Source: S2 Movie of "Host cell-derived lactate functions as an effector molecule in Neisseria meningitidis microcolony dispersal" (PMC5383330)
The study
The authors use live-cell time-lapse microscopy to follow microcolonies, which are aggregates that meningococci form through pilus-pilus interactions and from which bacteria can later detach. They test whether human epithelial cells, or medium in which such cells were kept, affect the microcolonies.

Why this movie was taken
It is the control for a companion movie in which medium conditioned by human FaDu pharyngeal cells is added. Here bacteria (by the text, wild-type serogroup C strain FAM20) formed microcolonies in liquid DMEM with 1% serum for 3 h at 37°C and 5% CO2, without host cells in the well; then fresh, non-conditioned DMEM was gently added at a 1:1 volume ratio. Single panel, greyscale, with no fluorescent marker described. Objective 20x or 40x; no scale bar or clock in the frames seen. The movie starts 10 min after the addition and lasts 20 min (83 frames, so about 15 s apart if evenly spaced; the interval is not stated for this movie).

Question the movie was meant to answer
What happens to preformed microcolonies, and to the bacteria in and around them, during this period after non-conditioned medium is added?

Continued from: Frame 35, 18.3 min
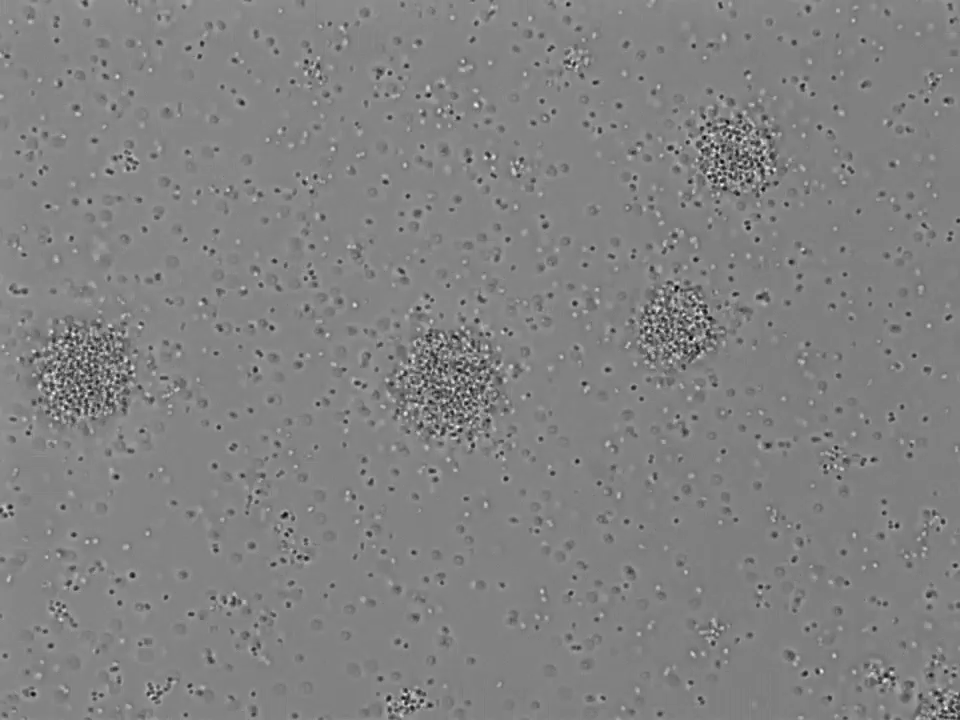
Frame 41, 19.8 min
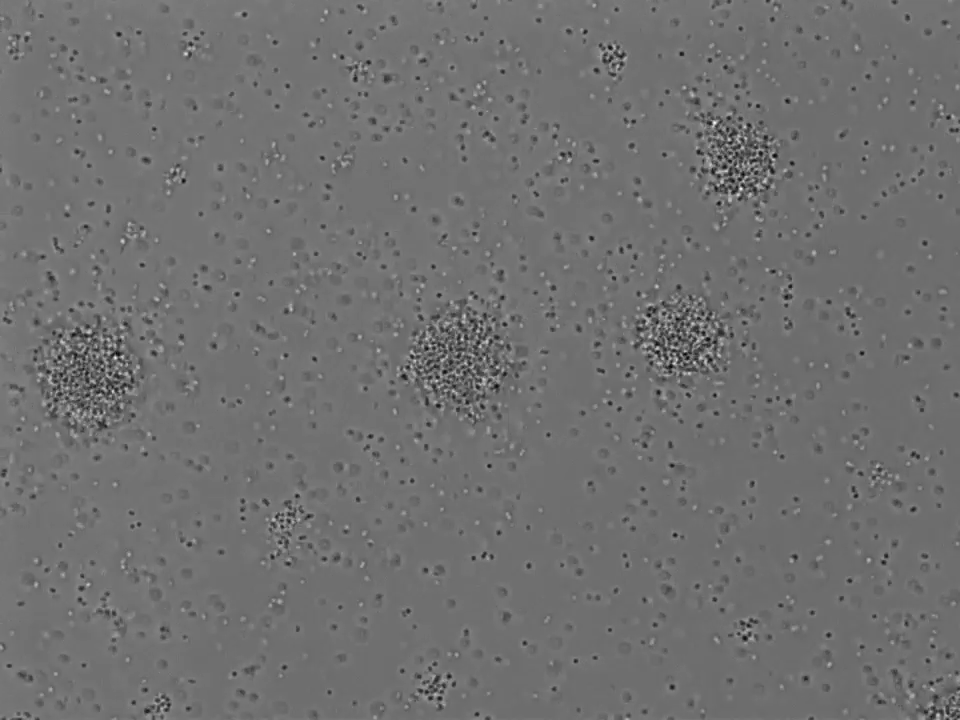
Small aggregates are still fusing nearly 20 min after the dilution, so the added medium has not abolished pilus-mediated adhesion. Two loose clusters in the open area between the leftmost and central microcolonies closed their gap step by step from about 18.8 min, met by 19.5 min and formed one rounder cluster with a few loose cells around it. Drift probably brought them together, and retracting pili then gathered the cells, although both moved in the flow and overlap cannot be wholly excluded. A small cluster beside the colony at the lower edge of view may also have joined it, but part of that colony lies out of sight.

The medium-sized colony became ragged at 19.3 min, then denser again by 19.8 min, ending slightly broader, which suggests reversible rim loosening, perhaps with some capture. The uppermost colony ends with a straggling fringe; cells may be arriving, leaving or drifting past.

The central colony kept drifting, without touching its neighbour. Free bacteria show no clear rise, so general dispersal is still absent.

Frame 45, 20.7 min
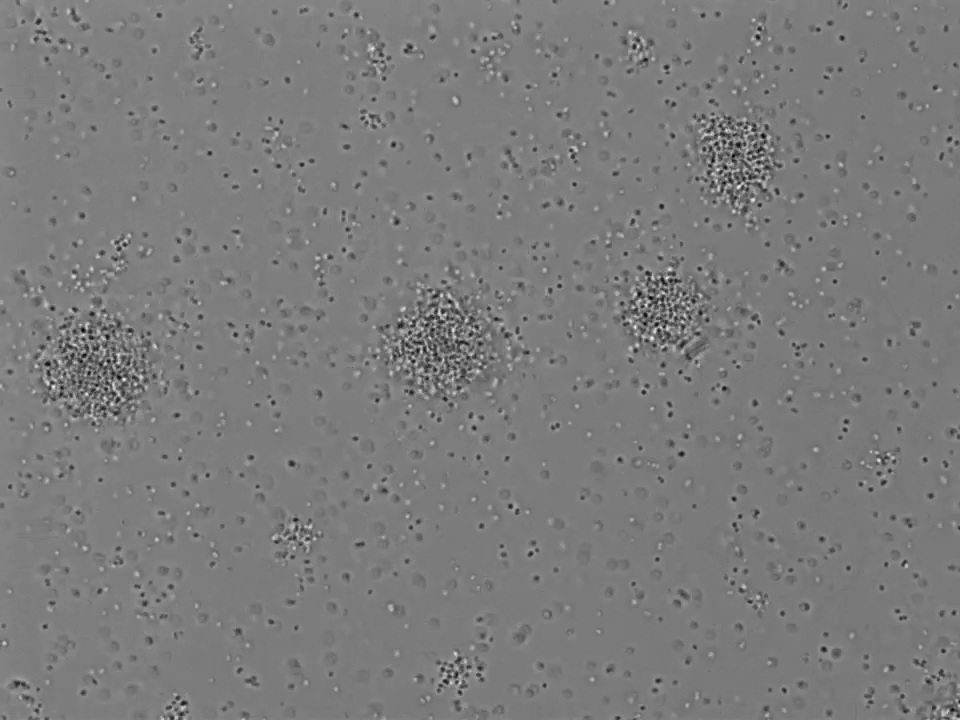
The microcolonies remain cohesive, and the small cluster formed at 19.5 min now passes a useful test: it has drifted as one body for about a minute, with a few cells trailing. That favours real pilus-mediated fusion over overlap at different depths.

The uppermost colony lost its straggling fringe by about 20.5 min without clearly growing, then became squarer with a short tail. Rim cells may have been reeled in, or passing cells may have drifted on; later tail formation again suggests uneven pilus tension or turning. The leftmost colony rounded up and looks slightly broader, while a loose string of cells has come close to its rim without joining. The central and medium-sized colonies drifted largely in parallel, keeping their spacing, so there is no sign of pulling between them.

One small compact cluster near the lower edge has become a scattered group. It may have loosened, although drift through focus could mimic this. Free bacteria show no clear increase, so any loss is local, not general dispersal.

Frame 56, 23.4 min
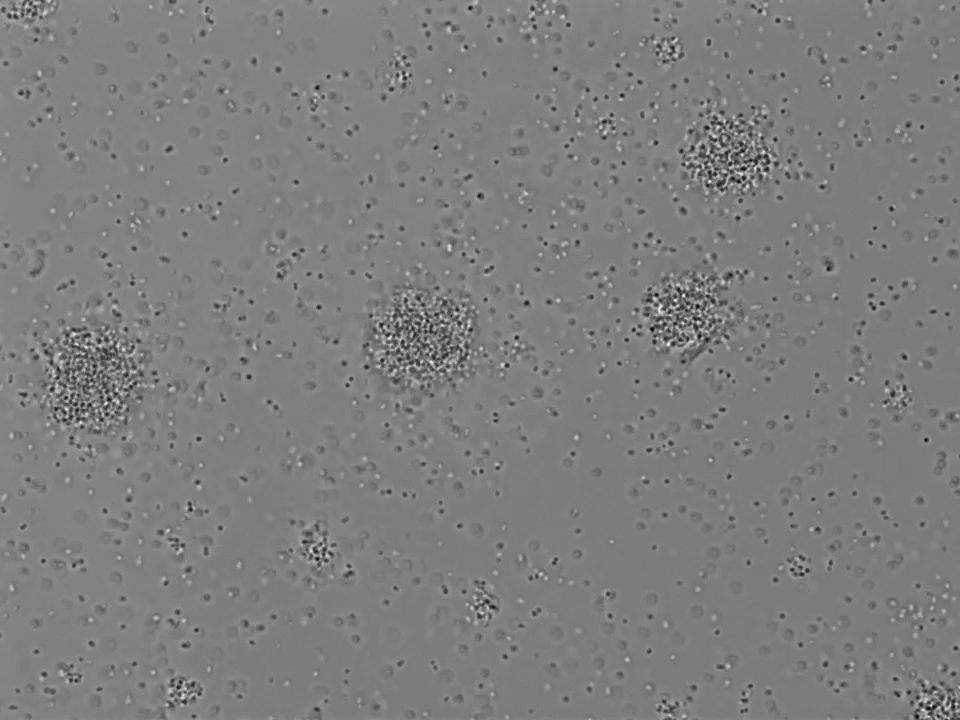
The leftmost microcolony has most likely captured the loose string, so the bacteria still adhere this late. The string bunched into a compact cluster at the rim by 21.0 min, touched by 21.2 min, formed a tapering neck by 21.5 min and left the colony taller on that side at 21.7 min; by about 22.2 min the outline was rounder again. These steps follow one another in one place, as expected if retracting pili bundle newcomers, reel them in and cells then rearrange. The colony ends no clearly wider, which is not surprising for so few added cells, though partial overlap cannot be excluded.

The central colony became ragged around 21.7–22.2 min, then regained a denser rim by 22.9 min, another sign that rim loosening is reversible. The uppermost colony lost its tail and rounded, though loose cells now fringe its far side.

The gap between the central and medium-sized colonies has widened, so approach does not ensure fusion when pili make no contact.

A small lower-right aggregate gathered by 21.2 min, loosened around 22 min and is compact again, so such groups reversibly tighten. Free bacteria show no clear increase.

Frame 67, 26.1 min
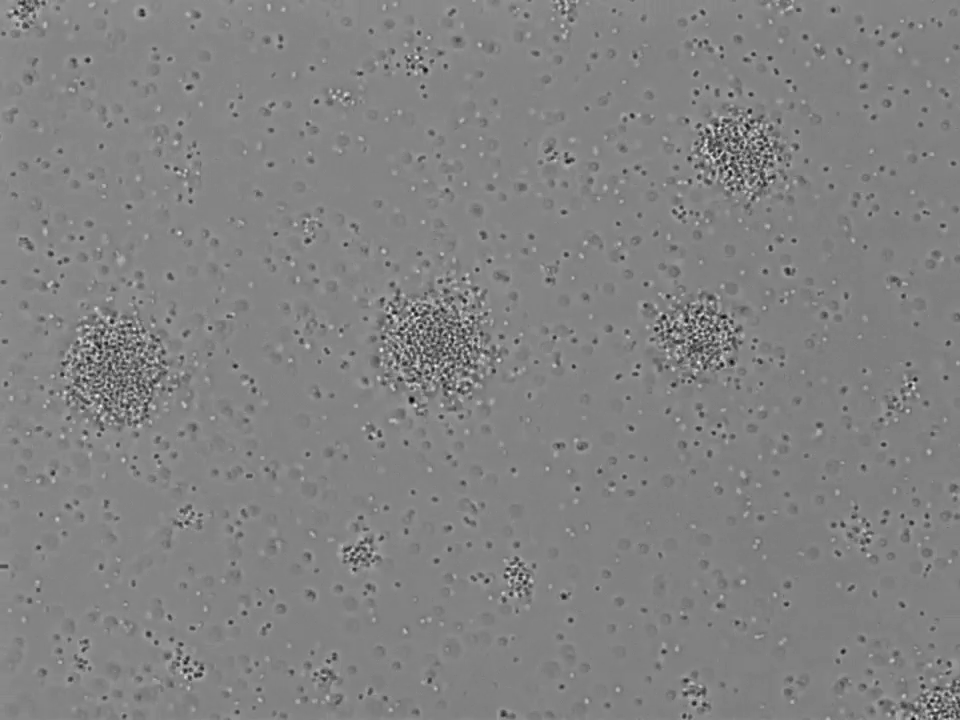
The uppermost microcolony has most likely captured a small cluster, so the bacteria are still adhesive this late. The cluster drifted down to the colony's rim by 23.9 min. By 24.4 min it was no longer separate and the colony bulged with loose cells on that side, then within about 15 s the outline was round again. Retracting pili probably pulled the newcomers in while contacts in the colony rearranged. The colony barely widens, as expected for so few added cells, though overlap at another depth remains possible.

The medium-sized colony has moved back over a fixed, streaked mark that showed beside it for about three minutes; the mark is not made of cells, so no strand was lost or drawn in. The colony was compact and round by 25.6 min, then loosened at the rim again. The leftmost and central colonies look slightly broader, perhaps from captured cells, rim loosening or focus.

Among the small clusters, several drift on intact, but one toward the lower right now looks looser, so compaction in such small groups may be reversible. Free bacteria show no clear increase, so there is still no general dispersal.

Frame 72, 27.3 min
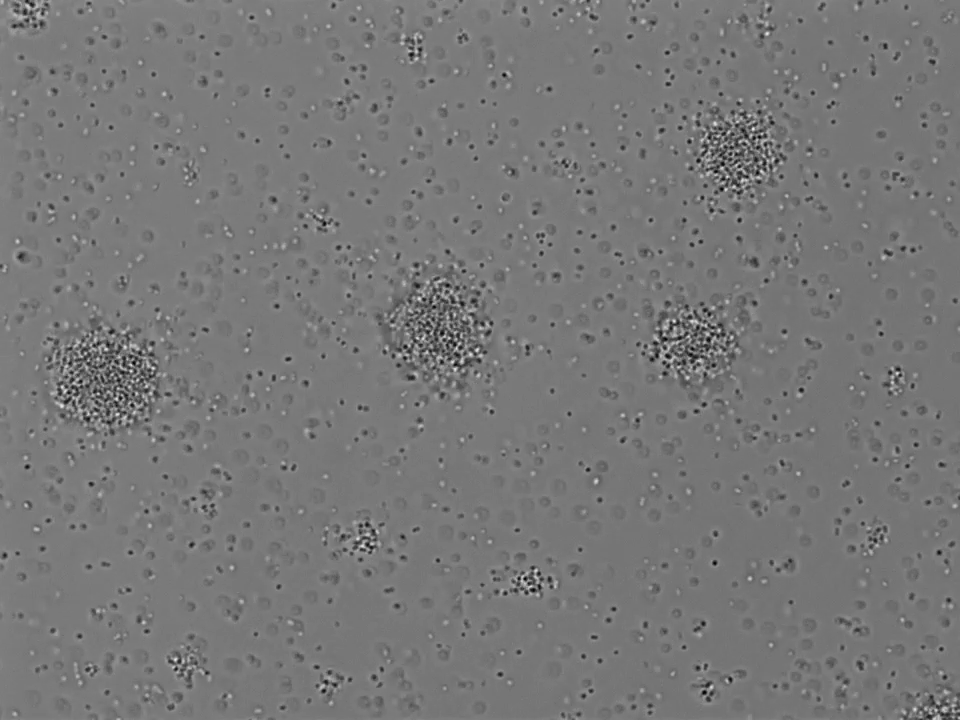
Small aggregates are tightening and loosening in place while the large microcolonies stay cohesive, consistent with pili that keep binding, retracting and letting go. The loose cluster toward the lower right regathered into a denser group by 26.8 min and stayed fairly tight, so its loosening at 26.1 min was probably not the start of dispersal. The stretched group above it also shortened into a compact cluster. Little net drift made both easy to follow, though turning or focus may contribute. By contrast, the two clusters below the central colony gained loose cells along their sides from about 27.1 min; these could be arriving, or losing hold.

The medium-sized colony has drawn its rim in again. The central colony became taller and slightly narrower, so the broadening I noted at 26.1 min did not last. The leftmost stayed broad and rounded again after flattening around 26.8 min, perhaps absorbing cells that fringed its inner side at 26.3 min. Free bacteria show no clear increase, so there is still no general dispersal.

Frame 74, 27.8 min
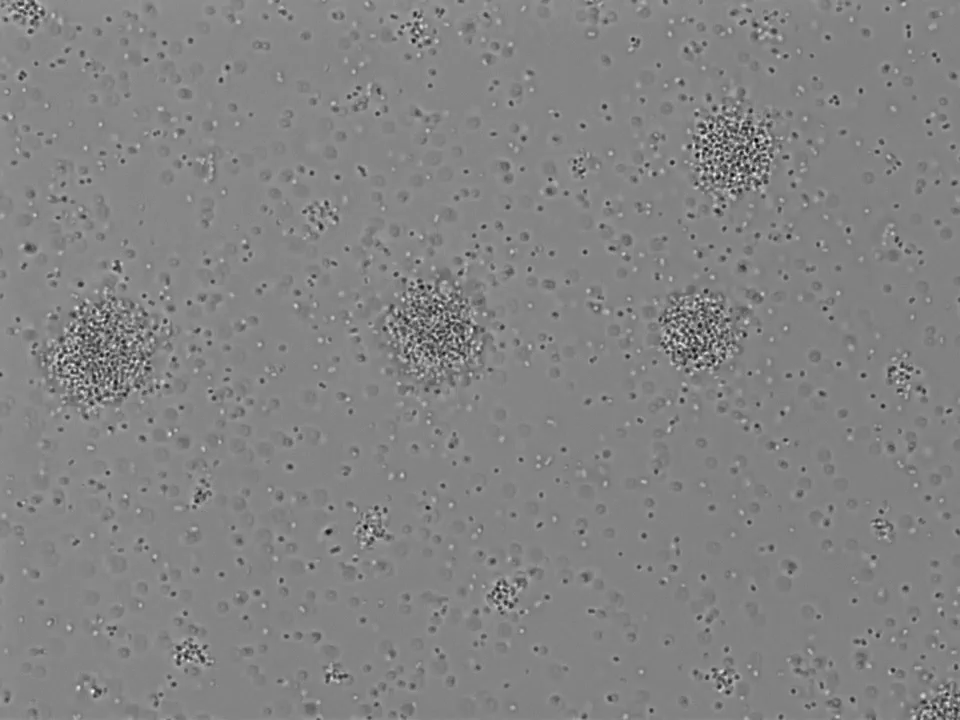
The aggregates are still remodelling in both directions without breaking apart, as expected if pilus contacts keep breaking and re-forming. The two clusters below the central microcolony have lost the loose cells along their sides. Beside the left one, those cells lay farther off by 27.6 min, so they were probably passing or weakly held and drifted away. The right cluster gathered into a compact clump, perhaps by retracting pili, though turning could contribute.

The leftmost colony stayed nearly round until 27.6 min, then became obliquely stretched with a looser rim by 27.8 min. It may be capturing cells, losing hold of some or turning, and a small focal shift could exaggerate the looseness. Over the same period, the medium-sized colony became rounder and denser, and the central one shortened. The small cluster at the right, level with them, looks looser, while the one below it tightened. Free bacteria show no clear increase, so there is no sign of coordinated dispersal.

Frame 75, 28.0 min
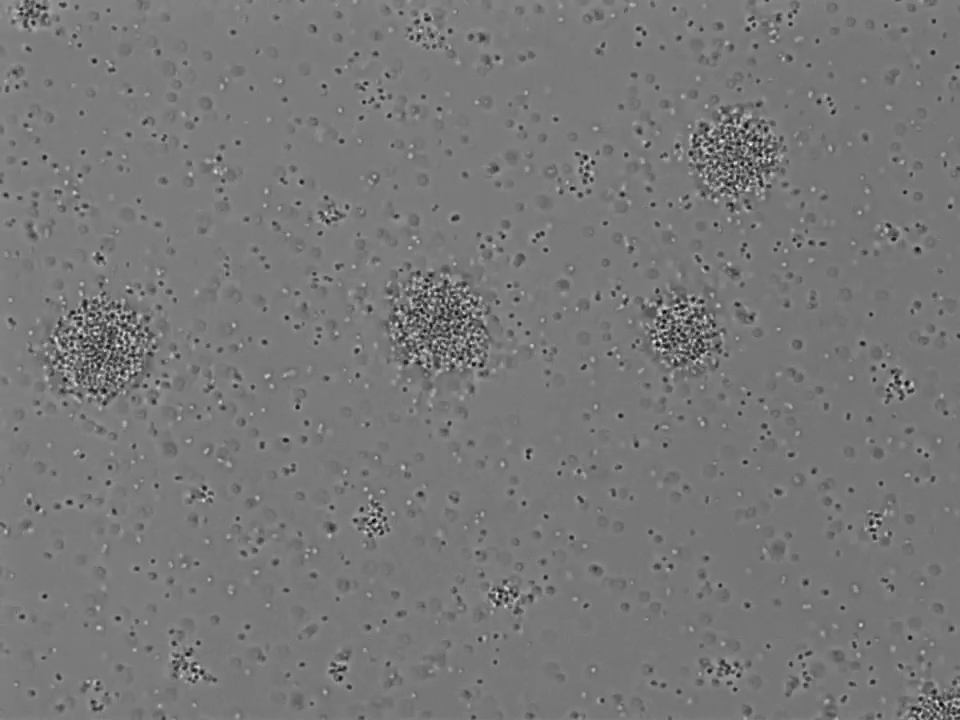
The microcolonies keep remodelling without coming apart. The leftmost colony has gone from obliquely stretched back to nearly round in about 15 s, so its looser shape at 27.8 min was probably not the start of break-up. Cells likely shifted as pilus contacts broke and re-formed, although turning could look the same. A few loose cells still sit around its rim.

The central colony has become squarer, with a flat lower side and a few faint cells beneath it. These could be losing hold or lying at another depth. The medium-sized colony moved slightly toward it and looks narrower with a looser rim, but the gap remains wide and a small focal change could account for the narrowing. The uppermost colony is rounder and slightly broader, without a visible capture.

The small clusters also diverge: the one between the leftmost and uppermost colonies has tightened, while the one just beside the uppermost colony has opened into a short string. Free bacteria show no clear increase, so there is still no general dispersal.

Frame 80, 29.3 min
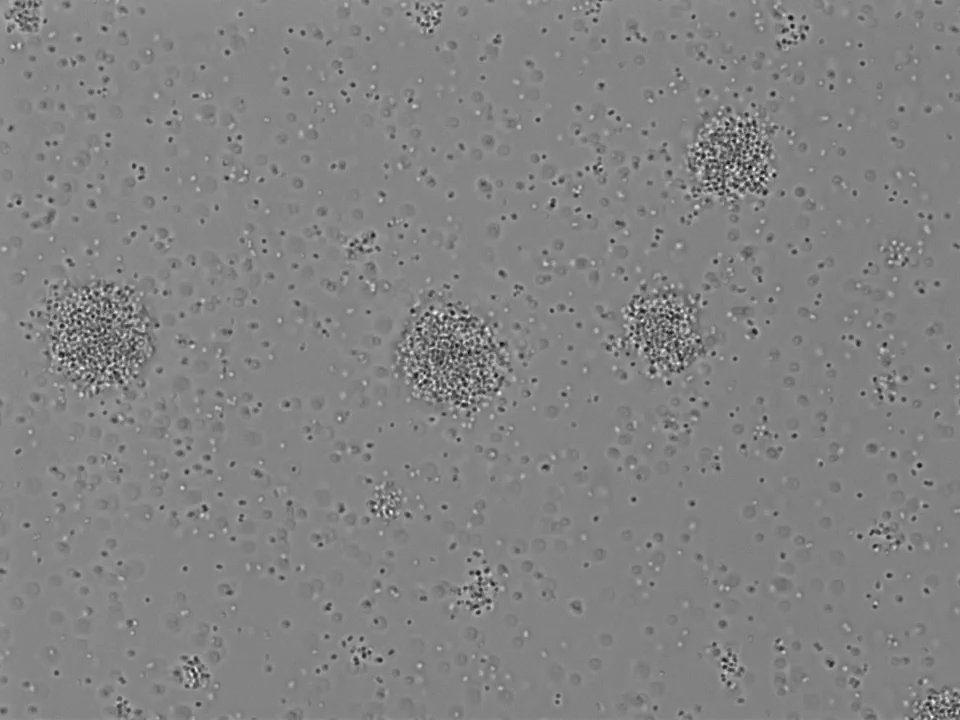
The central microcolony has probably gathered in the loose cells beneath it, so the faint cells I noted at 28.0 min were more likely held than being lost. They hung as a ragged tail at 28.3–28.5 min, the colony was broad-based at 28.8 min, and by 29.0–29.3 min it was round and slightly broader. Retracting pili could draw in the tail while cells rearranged, though turning or a focal change could contribute.

This colony and the medium-sized one have come closer, narrowing their gap by roughly a quarter to a third. Both moved, in opposite directions, and nearby small clusters went different ways, so one shared current does not explain it. The gap is also still wide for direct pulling, and there was no jump of the kind seen before earlier fusions. Local eddies are possible, as is gripping of the well bottom: in models of gonococci, colonies use pili to move over a substrate (PMC8132470).

Some small clusters loosen: the short string beside the uppermost colony has scattered, and the left cluster below the central colony tightened, but the right one spread. Free bacteria show no clear increase, so losses remain local.

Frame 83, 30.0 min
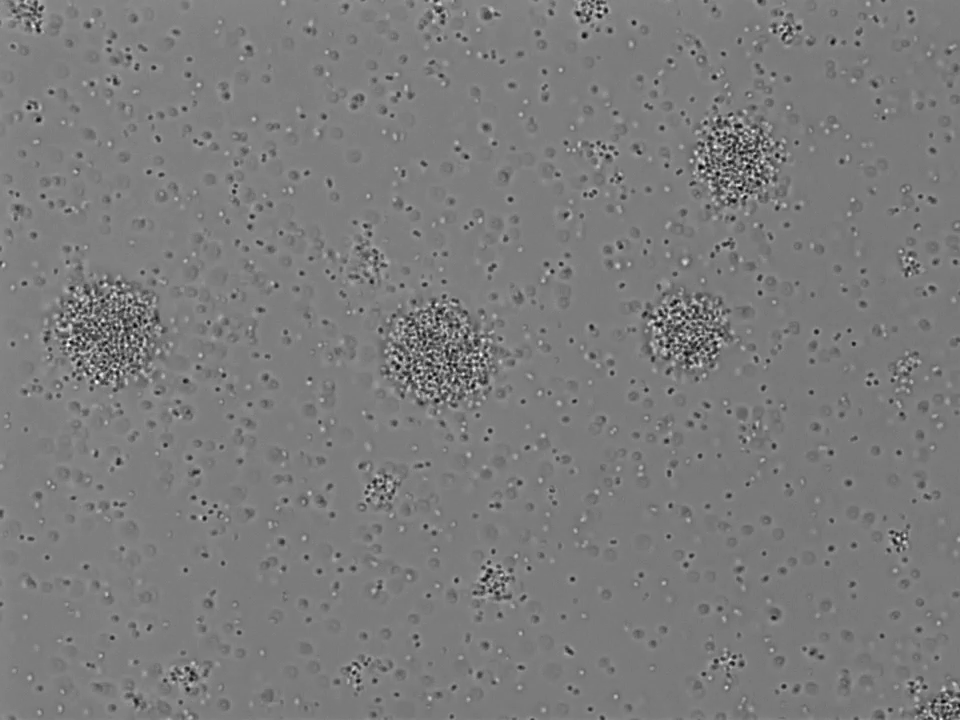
The microcolonies end the movie with dense, cohesive cores, still reshaping through pilus contacts that probably break and re-form. The medium-sized colony rounded by 29.5 min, became flat-topped and tapered at 29.8 min, then rounded again within about 15 s; the central colony slanted and recovered alongside it. Their gap reopened in about 30 s as the two moved in opposite directions. Colonies so close would not part in one shared current, and their pili never brought them together, so each seems to wander separately, in eddies or perhaps by gripping the well.

Local loosening also reverses: the right cluster below the central colony regathered by 29.8 min, and a small clump has re-formed beside the uppermost colony, perhaps partly from the string that scattered there. The cluster between the leftmost and uppermost colonies opened out, possibly while meeting loose cells below it. The halo of loose cells is thinner around most colonies than at 20 min, but has not wholly gone.

Across 20 min, colonies fused and remodelled without general dispersal or a rise in free bacteria. Dilution, fresh nutrients and gentle mixing therefore do not visibly trigger detachment here, though low-level shedding balanced by recapture remains possible.

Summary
Meningococci hold microcolonies together through type IV pili, which in other work extend, bind neighbouring pili and retract. Such a colony can stay cohesive while its cells exchange contacts and move past one another, much like a viscous droplet. Here that behaviour continued for 20 min after dilution. The central colony took in a bridged cluster by 10.2–10.5 min, then a second colony that made contact by 12.4 min, and was round by about 14 min. The uppermost colony fused with a neighbour by 13.7 min and was round within about 30 s. Drift seems to have supplied the encounters, and pilus retraction probably completed them. From about 16 to 18 min the drift slowed, small clusters became more numerous and all four large colonies gained a halo of loose cells, about twice as dense as before; it partly receded by the end. Capture continued: the leftmost colony probably took in a string of cells at 21.0–22.2 min and the uppermost a small cluster at 23.9–24.6 min. Small aggregates also merged, by 19.5 min for example, although some loosened locally. At 30.0 min the main colonies were still dense and round.

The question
After non-conditioned medium was added, preformed microcolonies persisted, fused and reshaped, while free bacteria did not increase. The movie answers clearly that there was no general dispersal in this field from 10 to 30 min: cells in groups of three or fewer went from about 1,000 to about 930 per field, and all four large colonies kept dense cores. In the companion movie with conditioned medium, by contrast, visible cells rise nearly threefold by about 22 min as the colonies come apart, so the same count would have shown dispersal. The answer is only partial for individual bacteria. They were not tracked, they lie at several depths and drift through view, so low-level shedding balanced by recapture would be missed. The loose halo could be partly such shedding. The first 10 min are unseen.

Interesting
Colonies sped up just before contact (12.2–12.4 and 13.4–13.7 min). Retracting pili may bridge the last gap. Moderate confidence, because two events in drifting fluid are few. Tracking many pairs in still medium, wild type against a *pilT* mutant, which in meningococci still aggregates (PMC8445170), with passive beads to report flow, would test this.

The smaller merged pair rounded within about 15–30 s, but the larger central one took about 1–2 min from contact. Models of gonococcal colonies predict a relaxation time that grows with the square of colony radius (PMC8132470). Rounding itself is fairly certain; its control is a guess from two cases. Shape relaxation could be measured against size while PilT activity or pilus number is varied, with labelled cells to reveal mixing.

The halo and the small clusters appeared together as drift slackened, rising from about four small clusters per field to about fourteen. Bacteria may gather and aggregate once they are no longer swept past, or rim cells may have loosened, or focus and settling may contribute. Because free cells fell slightly rather than rose, gathering seems likelier, with low confidence. Three-dimensional tracking of mixed, differently labelled free and colony-derived bacteria would separate these sources; a pilus-deficient strain would test pilus dependence.

